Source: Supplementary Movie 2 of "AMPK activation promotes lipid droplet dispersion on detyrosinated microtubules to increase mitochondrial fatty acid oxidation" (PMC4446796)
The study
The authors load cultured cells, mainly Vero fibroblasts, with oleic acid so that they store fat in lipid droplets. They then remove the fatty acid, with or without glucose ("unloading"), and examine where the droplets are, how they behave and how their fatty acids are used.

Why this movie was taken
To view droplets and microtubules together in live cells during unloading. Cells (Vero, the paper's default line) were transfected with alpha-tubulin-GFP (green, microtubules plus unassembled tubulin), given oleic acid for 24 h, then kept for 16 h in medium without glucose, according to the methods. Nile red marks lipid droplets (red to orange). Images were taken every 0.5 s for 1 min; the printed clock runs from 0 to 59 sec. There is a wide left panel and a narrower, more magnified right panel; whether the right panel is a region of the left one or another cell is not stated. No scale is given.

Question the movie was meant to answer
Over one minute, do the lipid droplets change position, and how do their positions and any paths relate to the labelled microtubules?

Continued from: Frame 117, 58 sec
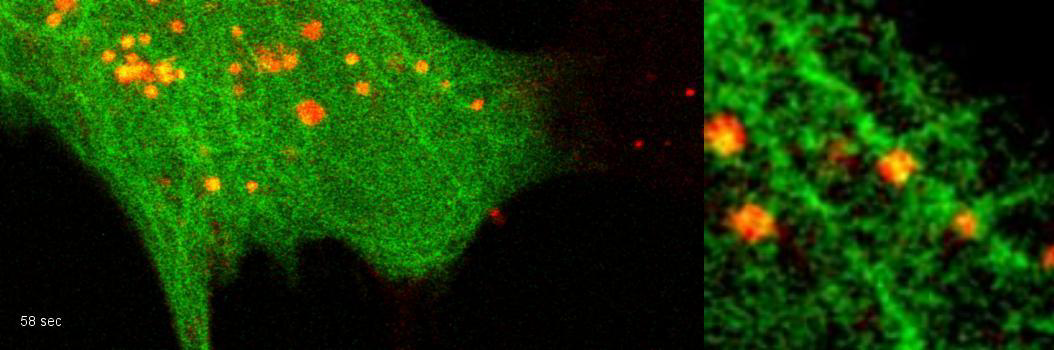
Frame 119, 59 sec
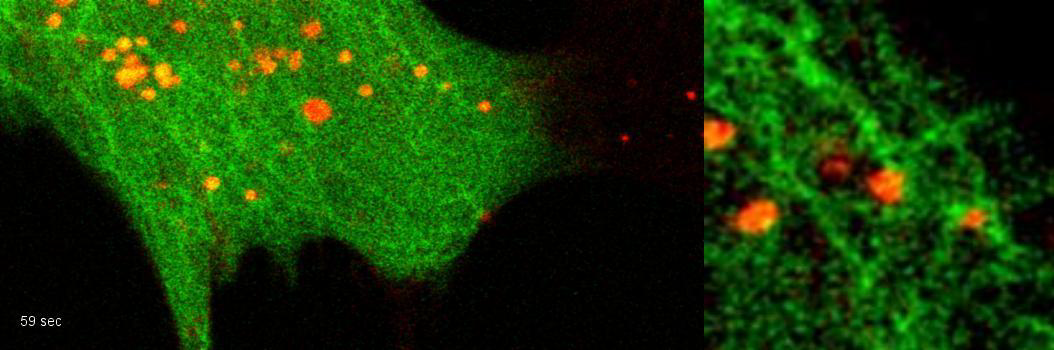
The traveller slips away from its filament again, so its return to the bright end did not hold it. It stays nearly still for about half a second, then moves about half its diameter back into the lobe, across rather than along the filament. A loose tether, an unseen track or a cytoskeletal shift could explain this. The large droplet, if I have followed the right one, becomes a compact disc but stays dim, as expected if it is still partly out of focus. A microtubule or bundle sharpens between it and the next droplet inward without overlapping either. The small droplet only jitters.

Deeper in the cell, two clustered groups loosen into more distinct droplets, so contact again need not mean fusion.

Over the minute, the droplets reposition in brief, reversible bursts between pauses. Some paths follow microtubules, as expected for motor-driven transport, but others cross them or lack a resolved track. Motor activity and fatty acid delivery to mitochondria remain untested here.

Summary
This fibroblast keeps fat in lipid droplets after 16 h without glucose and probably burns the released fatty acids in mitochondria, which are unlabelled. Microtubules offer tracks for droplet transport; in COS1 cells, droplet movement depends on kinesin-1 and dynein (PMC4976208). Over the minute, droplets alternate pauses with brief, reversible bursts. One small droplet, the traveller, runs for 3 s, slips back slightly, advances in bouts along a curved filament by 13 s, and turns back down that strand by 17 s. A large neighbouring droplet holds until about 15–17 s, runs about three diameters inward by 19 s, then rebounds. At 25–30 s the traveller runs nearly two diameters out along a straight microtubule or bundle and back, while a smaller droplet crosses that filament rather than following it. The traveller and large droplet approach each other, touch for 4 to 5 s, then separate by 45 s without visible fusion. By 59 s the small droplet has advanced outward along its tubulin line and deeper clusters have loosened. The large droplet's Nile red fades, recovers almost fully by 46 s, then fades again, which suggests focus changes rather than fat depletion; Nile red across the cell does not fall.

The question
The movie answers partly. Droplets clearly change position: comparing 0, 13, 25, 50 and 59 s shows local rearrangement, although some droplets end near where they began. Their different directions and timing argue against cell-wide drift. Their relation to microtubules is less certain. The best support is the traveller's excursion out and back along a straight filament that hardly shifts sideways (25–30 s), its course along a curved filament (9–13 s), and droplets aligned along tubulin (50 s). However, the large droplet's run (17–19 s), the small droplet's crossing (26–29 s) and the traveller's late sideways steps (54–59 s) follow no resolved track. Filaments also shift, and overlap does not prove attachment. This movie includes neither microtubule disruption nor a fed control. In the study's companion movie, nocodazole-treated droplets stay clustered and keep nearly the same pattern from first to last frame, while untreated glucose-free ones rearrange, which supports a need for microtubules.

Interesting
Mobility differs between droplets. The largest ends about a third of its diameter from its starting place, but wanders by roughly 0.7 of a diameter along the way, for example at 7–9 s. It is therefore confined rather than fixed, perhaps by drag, crowding or tethering. I am confident about this droplet but not about a size rule, since another large droplet ran. Tracking many droplets in three dimensions, with and without nocodazole, would test it.

Droplets touch and separate repeatedly, in the deeper clusters and at 30–45 s. Their surface proteins may prevent coalescence while droplets share tracks or tethers. I am fairly confident that visible fusion is absent, but contact in depth is uncertain. Fast volumetric imaging, with fluorescent fatty acid in one droplet population, would test contact and lipid exchange.

The traveller's filament bends and straightens at about 10–15 s around its passage. The cargo may deform its track, or independent forces may move both. I have low confidence in cause. Faster imaging of labelled microtubules and motors, with acute motor inhibition, could show which moves first.

